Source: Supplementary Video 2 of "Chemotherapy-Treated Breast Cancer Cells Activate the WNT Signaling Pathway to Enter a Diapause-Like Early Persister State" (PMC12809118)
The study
The authors treat triple-negative breast cancer cell lines, mouse xenografts and patient-derived organoids with docetaxel or carboplatin, and study WNT pathway activity in the cells that survive. Live-cell imaging is used to follow reporter activity in single cells over time.

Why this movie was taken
It belongs to the untreated (UNT, no drug) condition, the comparison for the drug-treated movies. The cells are MDA-MB-231-TGP, a human line stably carrying the TOP-GFP reporter (7xTcf-eGFP). Green is GFP, reporting WNT/β-catenin transcriptional activity; GFP-positive cells are called WNT-High, the others WNT-Low. The greyscale image shows all cells. The printed clock runs from 0 to 2 days; the paper's tracking used images every 2 h for 60 h. Scale bar 400 µm; printed field 1.75 x 1.29 mm.

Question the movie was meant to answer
In untreated culture, how does the WNT reporter signal of individual cells behave over time, and what was the earlier reporter state of cells that are green late in the recording?

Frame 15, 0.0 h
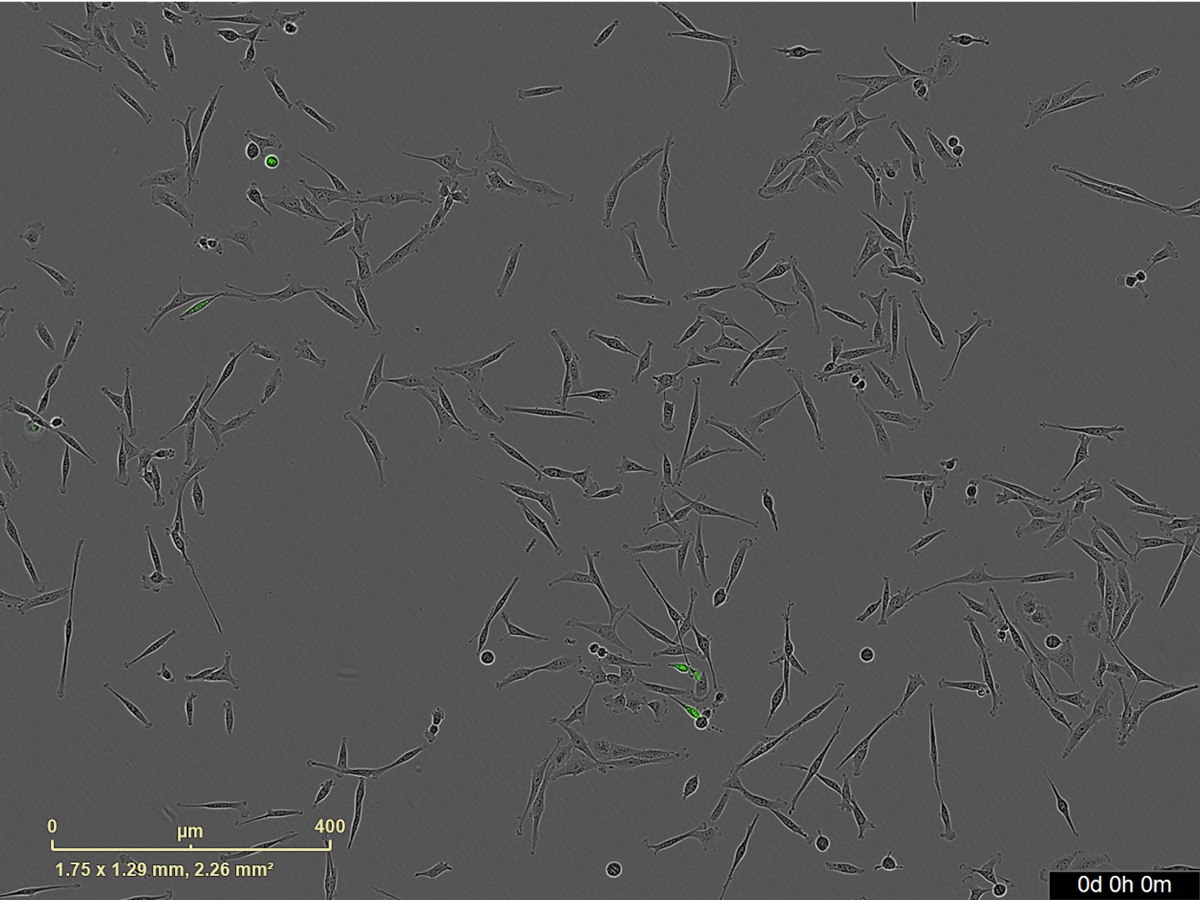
These are MDA-MB-231 cells, a mesenchymal-like triple-negative breast cancer line, growing without drug and each reporting its own WNT/β-catenin output. In the known pathway, a destruction complex of Axin, APC, CK1 and GSK3 keeps marking β-catenin for degradation. WNT binding to Frizzled and LRP5/6 restrains that complex, so β-catenin accumulates, enters the nucleus and joins TCF/LEF factors, here at the seven TCF sites driving eGFP. Because GFP takes time to mature and is usually long-lived, its signal lags behind pathway activity and can outlast it, fading through degradation and dilution at division.

At the start, WNT-High cells are rare: among a few hundred cells, only about five carry clear GFP. Two or three lie close together in one cluster, which could reflect shared ancestry or a local signal, while an elongated cell and a rounded cell are positive elsewhere among WNT-Low neighbours. The culture is sparse, with spindle-shaped cells extending protrusions over open substrate, as expected of motile cells. Scattered round cells, some in pairs, are probably dividing, though some may be dying or loosely attached. Following individual cells will test whether later WNT-High cells were already positive, descend from positive cells, or switched on from WNT-Low.

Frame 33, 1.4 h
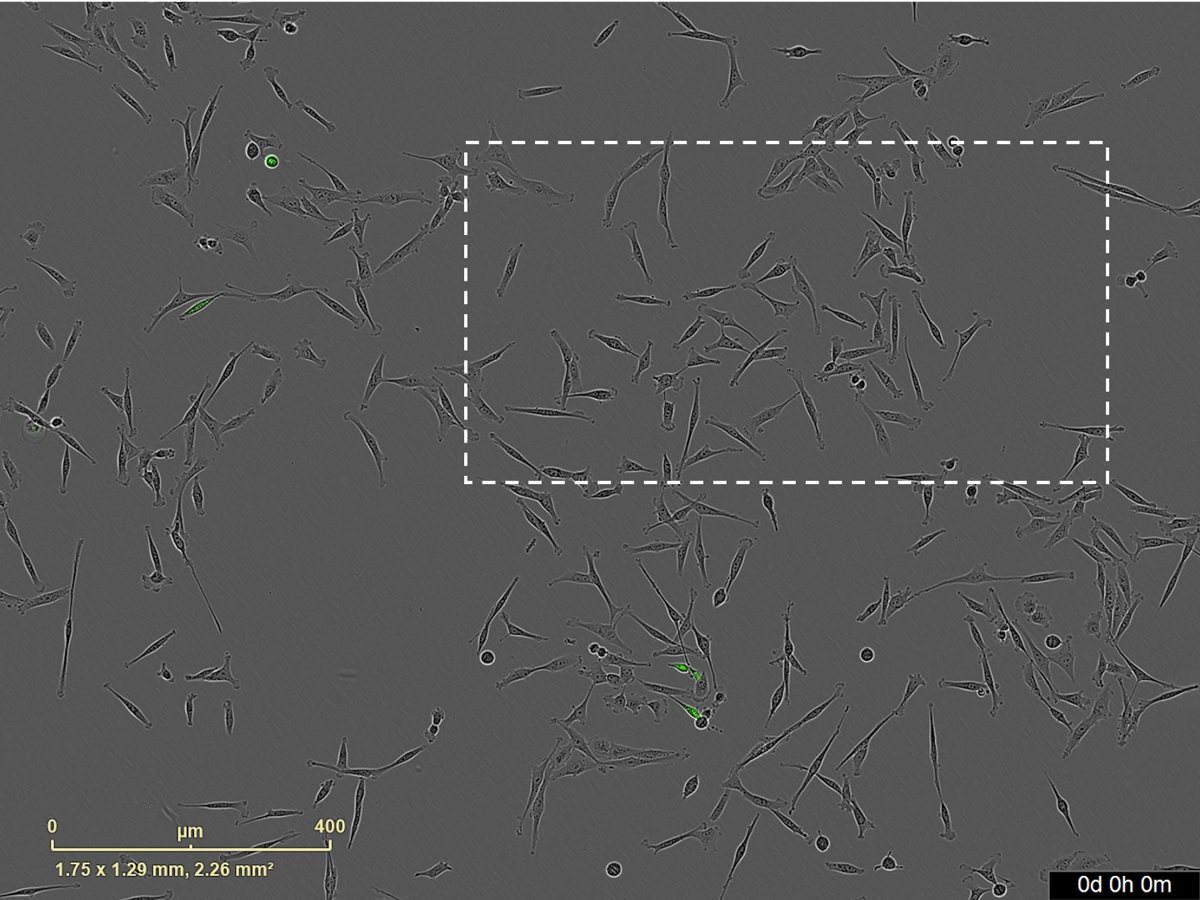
The cells have not advanced in biological time: the printed clock still reads zero, and every cell, including the rounded, possibly dividing ones, keeps its exact position, shape and GFP level. This is the same starting moment held still while the authors outline a region, so the unchanged signal says nothing about how stable the reporter is.

The outlined group is informative as a starting population. Its several dozen spindle-shaped and polygonal cells all appear WNT-Low, while the clear WNT-High cells lie outside it. If cells here later become GFP-positive, the main explanations would be new reporter activation in a WNT-Low cell or migration of a positive cell from outside, and continuous tracking could separate these. One caution is that WNT-Low means no visible GFP here; some of these cells may have weak β-catenin/TCF activity, or recently begun transcription whose GFP has not yet matured.

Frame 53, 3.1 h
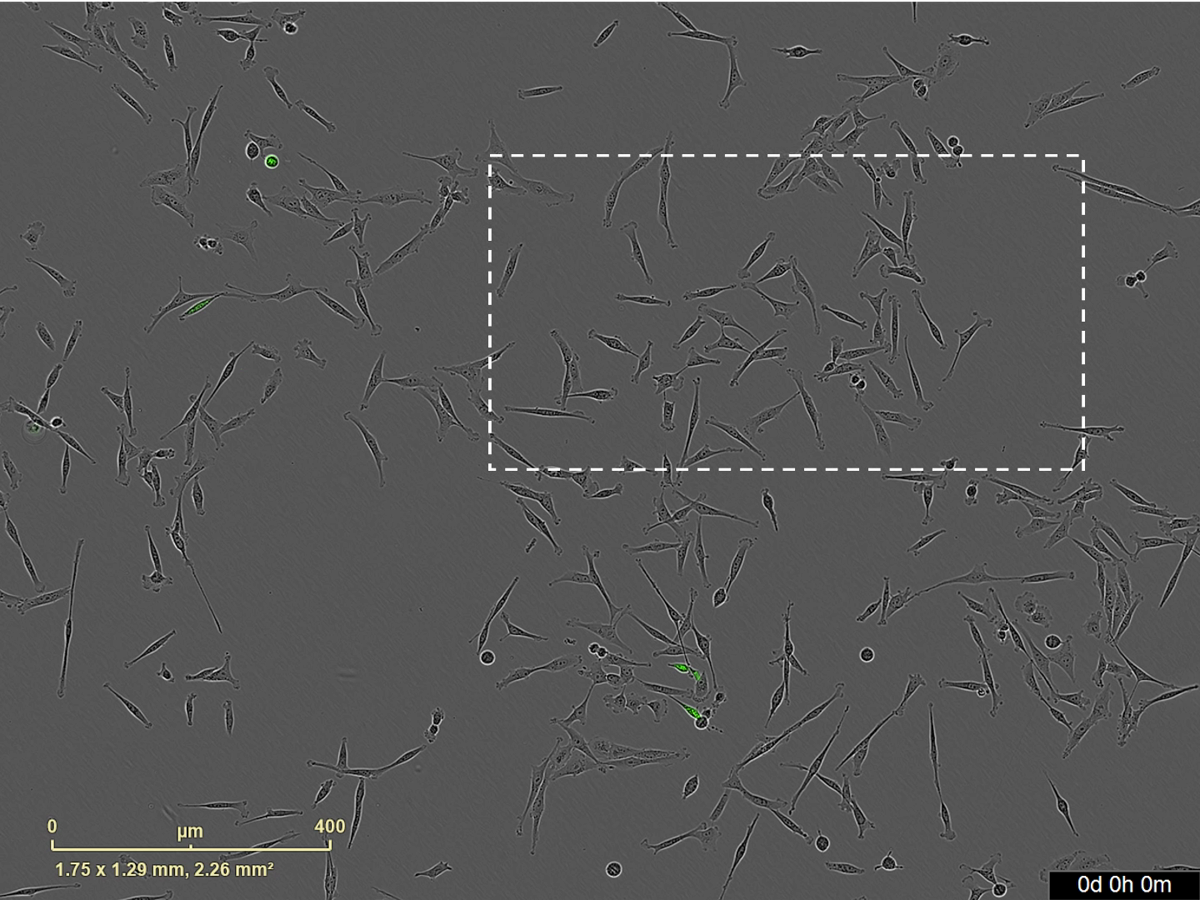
The culture is still at its starting moment: the printed clock reads zero, and no cell has moved, divided or changed its GFP level. The labelled hours therefore contain no biological time, and the constant signal is not evidence of steady β-catenin/TCF activity. Motile MDA-MB-231 cells would be expected to shift their protrusions over three real hours, and here even the finest ones are identical.

The outlined cells remain WNT-Low, including the tight pair of small round cells among them, which may be daughters just after division or dying cells. Outside the outline, a round cell near the far edge of the culture carries a faint, haloed GFP signal. It lies out of focus, so it is probably loosely attached or floating above its neighbours, and its dimness cannot be read as weaker β-catenin/TCF output than in the sharply focused WNT-High cells. Whether reporter level is graded among attached cells has to be judged from cells in the same focal plane.

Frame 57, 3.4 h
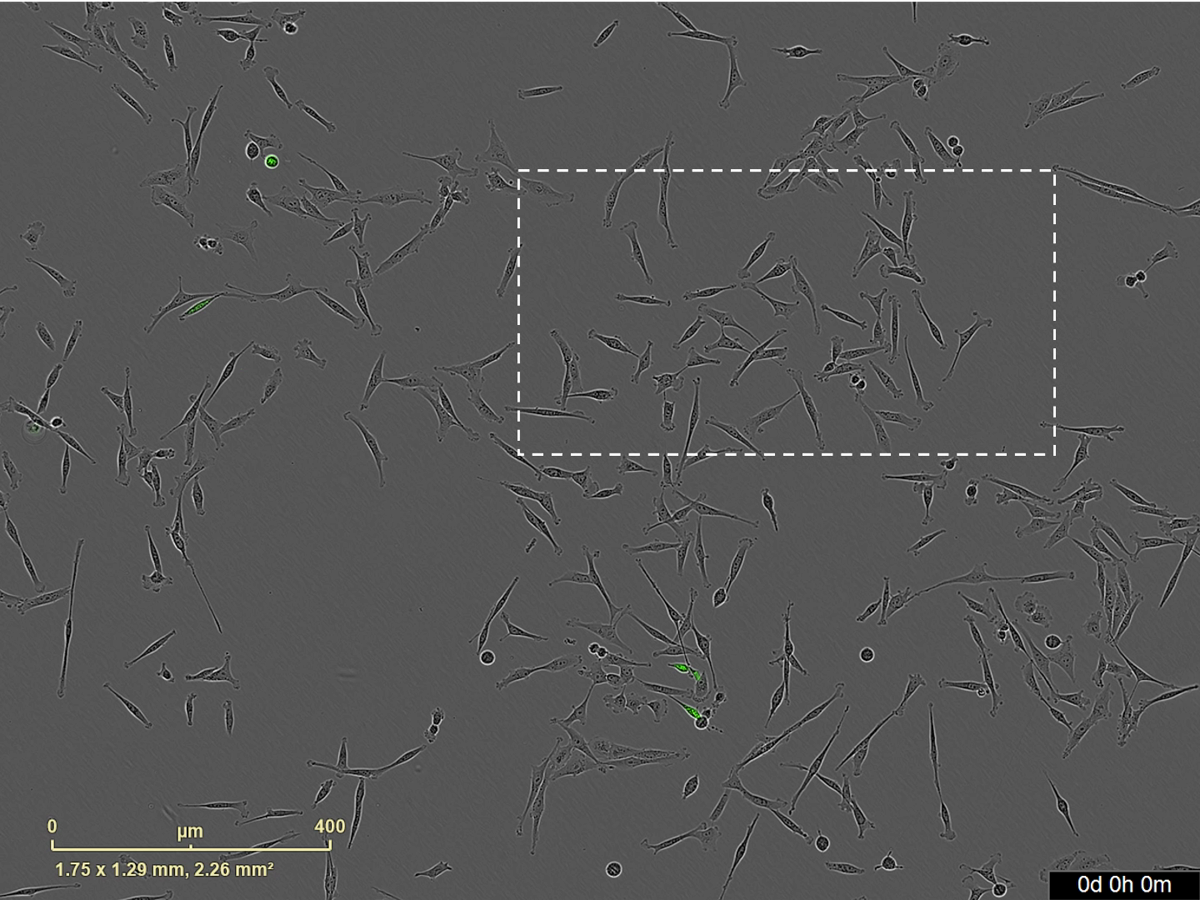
The cells are still at their starting moment: the clock reads zero, and every protrusion, rounded pair and GFP-positive cell is unchanged, so WNT output has had no time to rise or fall. Only the authors' outline has moved, tightening around the central group and leaving some cells at its margin outside or cut by the border.

The cells that remain inside all still lack visible GFP, and the nearest clear WNT-High cells sit well outside, in the cluster beyond the group. Open substrate flanks much of this group, which should make individual cells easier to follow but also gives motile MDA-MB-231 cells room to cross the border. A later GFP-positive cell here therefore cannot be assigned a WNT-Low origin from its position alone; its own track, or that of its mother, has to be traced back to this moment.

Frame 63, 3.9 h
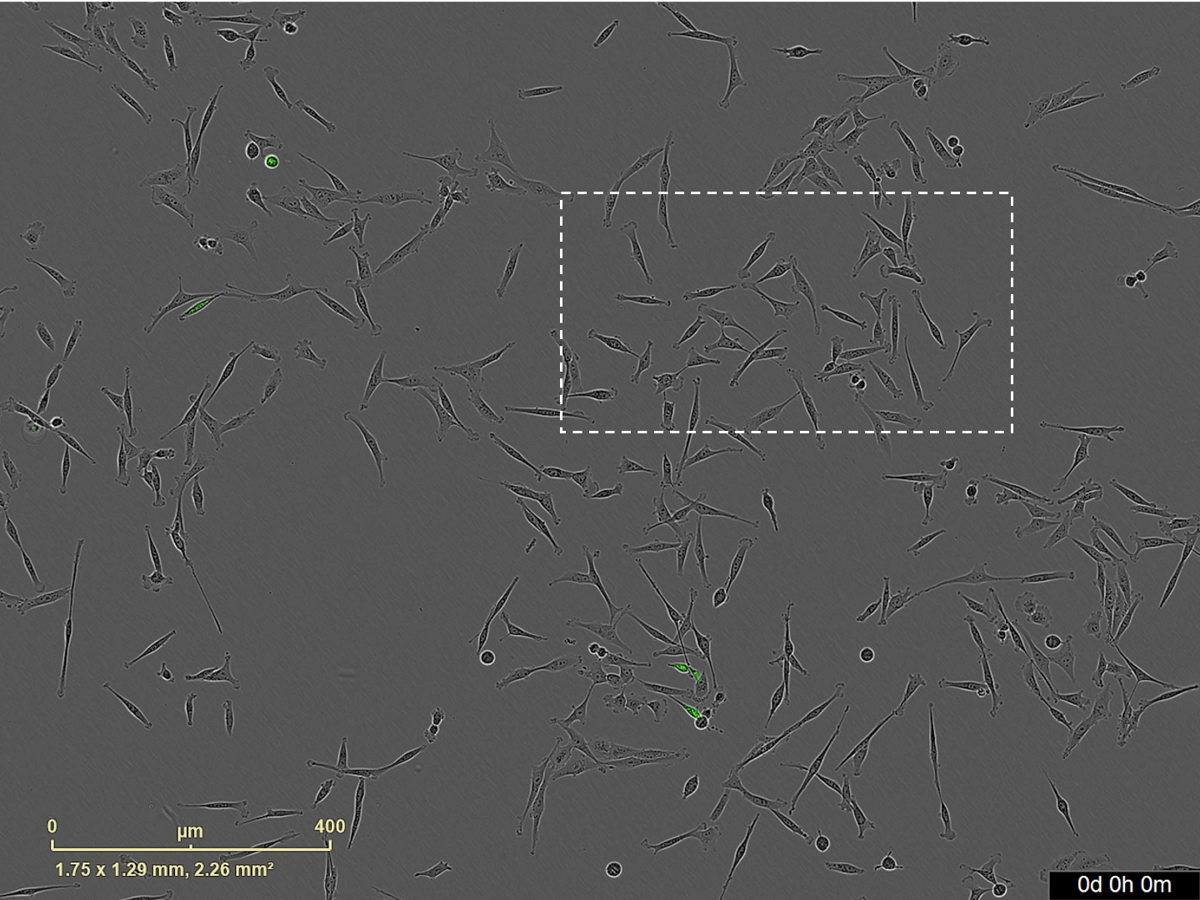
The culture is still at time zero: the clock has not advanced, and no cell has moved, divided or changed its GFP level while the outline narrows further around the same WNT-Low group. This gives no evidence yet for stable or changing WNT output.

The starting state does offer one clue about inheritance. The rounded WNT-High cell lies beside a rounded cell without visible GFP. Soluble GFP is normally shared roughly equally between daughters at division, so these two are probably not newly separated sisters, but unrelated neighbours in different reporter states. If so, being close together is not enough to give two cells the same β-catenin/TCF output. Rounding also makes a cell thicker and concentrates its GFP signal, so this cell's brightness need not mean stronger transcription than in the flatter, elongated WNT-High cell nearby.

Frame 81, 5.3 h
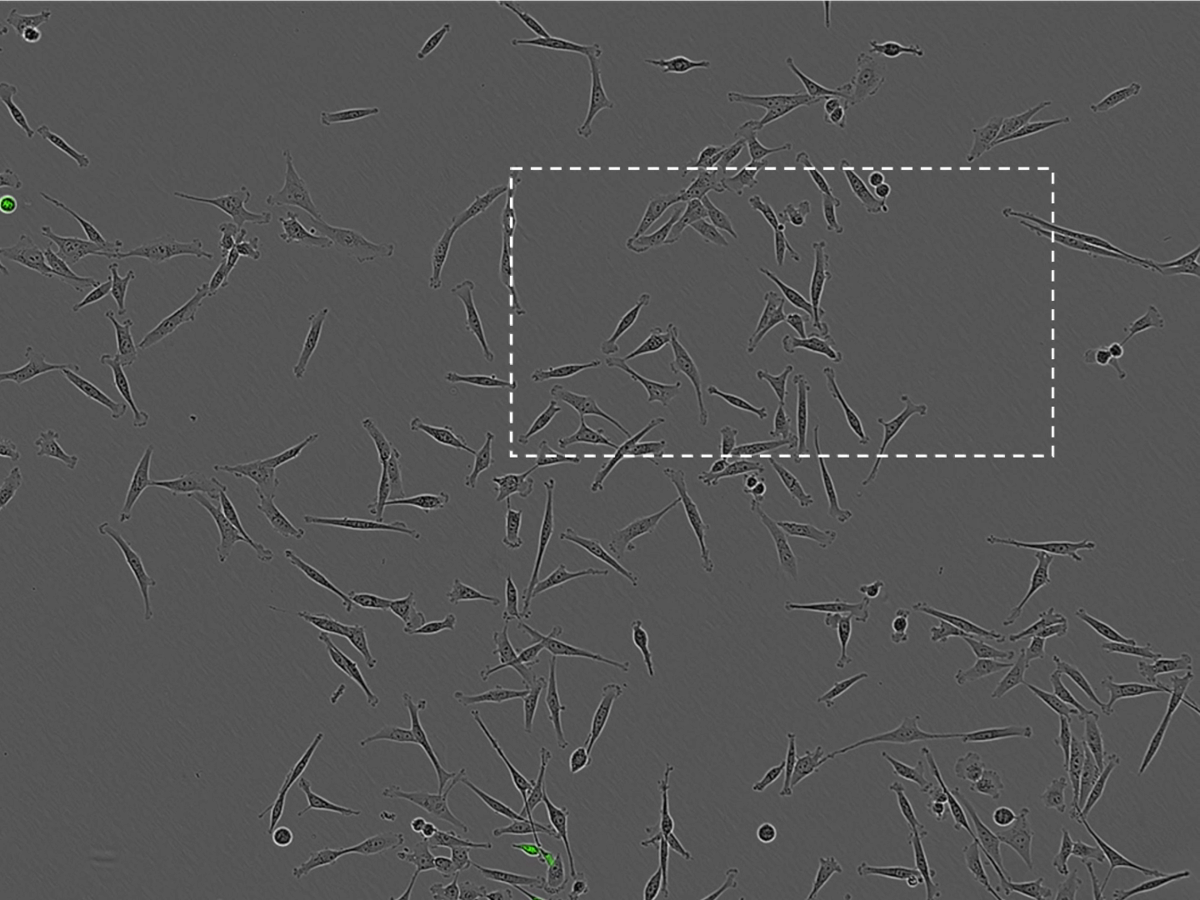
The cells are still at their starting moment. The view is being enlarged, and although the clock has left it, neighbouring cells keep the same shapes and relative arrangement, including the round pairs. The apparent growth and drift of cells is therefore not spreading or migration, and the elongated WNT-High cell has passed out of view rather than lost GFP.

The outline is sliding over the cells, so my earlier treatment of its contents as a fixed starting population was premature: it now takes in the compact cluster above and leaves out several lower cells, including the tight round pair. The newly enclosed cells also lack visible GFP.

Enlarged, these WNT-Low cells vary in form: many are bipolar spindles, others are broader with several protrusions, and the cluster's cells touch. In MDA-MB-231 cells, which have little E-cadherin, such contacts are probably loose. Differences in shape and crowding alone evidently do not bring visible reporter activity here.

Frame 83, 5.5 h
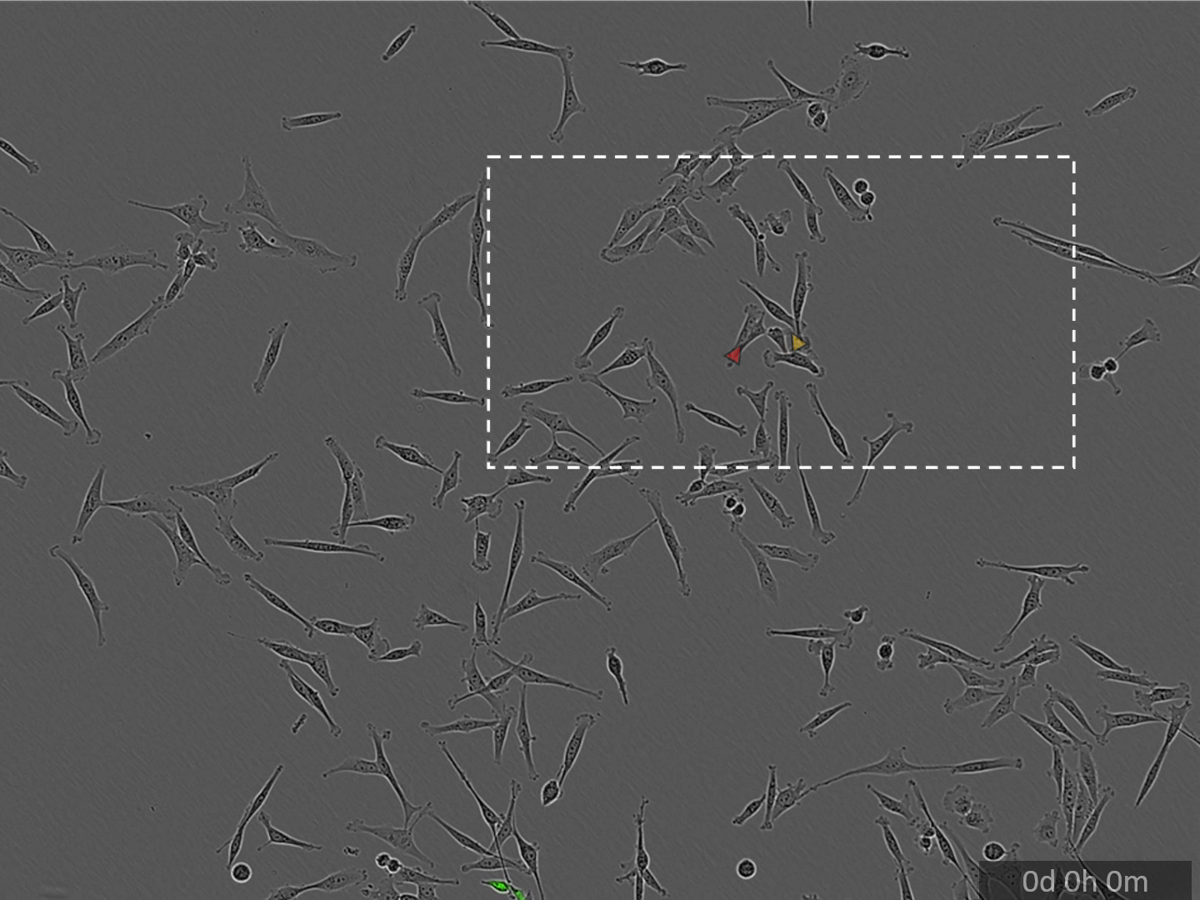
The cells are still at their starting moment: the clock is back in view at zero, and every cell keeps its form and contacts as the view enlarges. WNT output has therefore had no time to change, and the positive cluster near the edge is only being cropped.

The authors now point to two places in one small knot of WNT-Low cells. One mark sits at the lower end of a broad, polygonal cell. The other lies where a spindle cell, a small cell and a transverse cell meet, so its target is uncertain. The candidates all lack visible GFP and probably share a similar local environment, including any short-range WNT. If their reporter states later diverge, differences within the cells would become a plausible cause, such as receptor level, β-catenin turnover or cell-cycle stage.

The marked cells were probably chosen with hindsight, so they can show that a transition is possible, but not how common it is.

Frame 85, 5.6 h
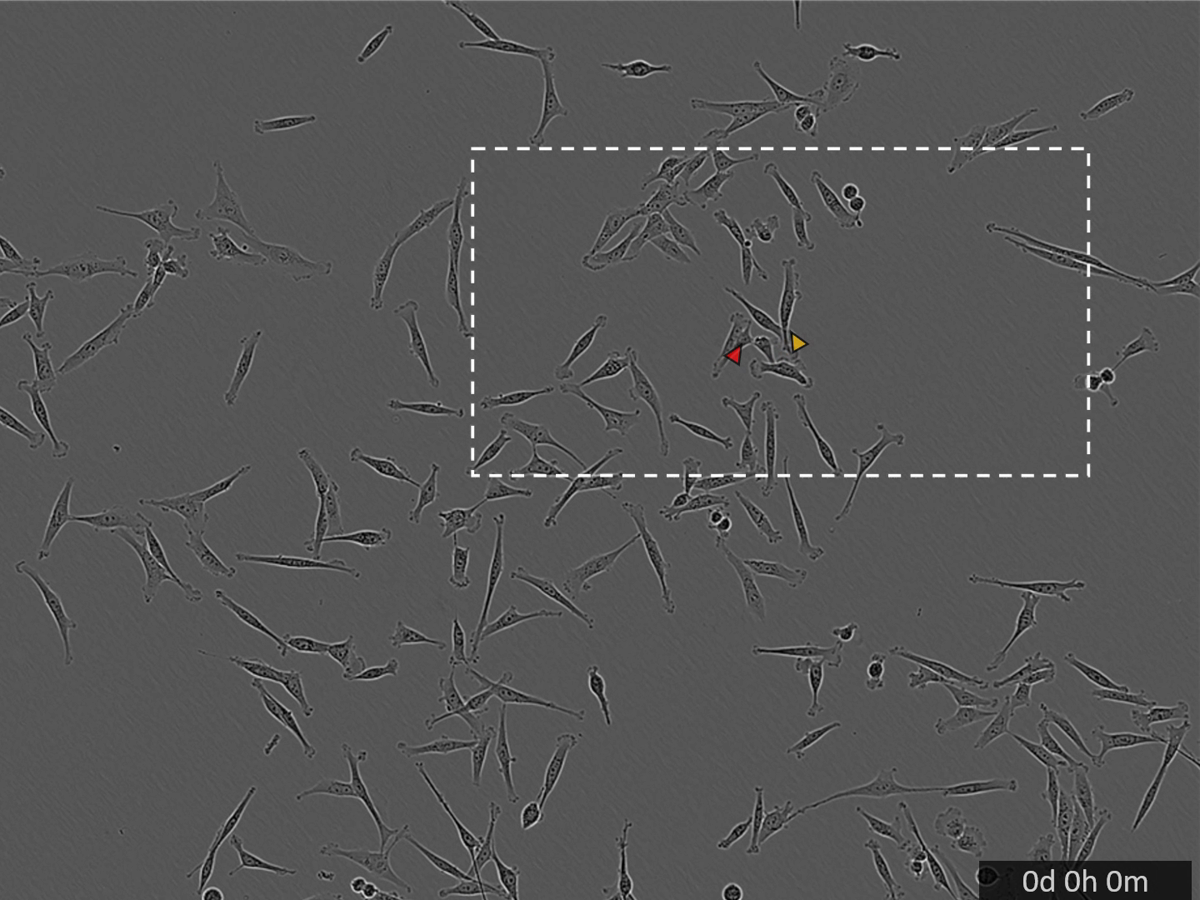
The cells are still at their starting moment: the clock reads zero, and the marked knot keeps the same shapes and contacts while the view enlarges. The WNT-High cluster near the edge has been cropped away, so its disappearance is not a loss of GFP.

My earlier placement of the marks now looks too firm, because the cells slide beneath them as the view enlarges. The first mark now overlaps the body of the broad cell rather than its lower end, while the second has ended up beside the converging spindle cells, so which cells are meant remains provisional.

All the candidates still lack visible GFP. MDA-MB-231 cells are known to have little E-cadherin, so relatively little β-catenin should be held at their junctions. That evidently does not by itself switch on the reporter, probably because the destruction complex still removes most of the free β-catenin in these WNT-Low cells.

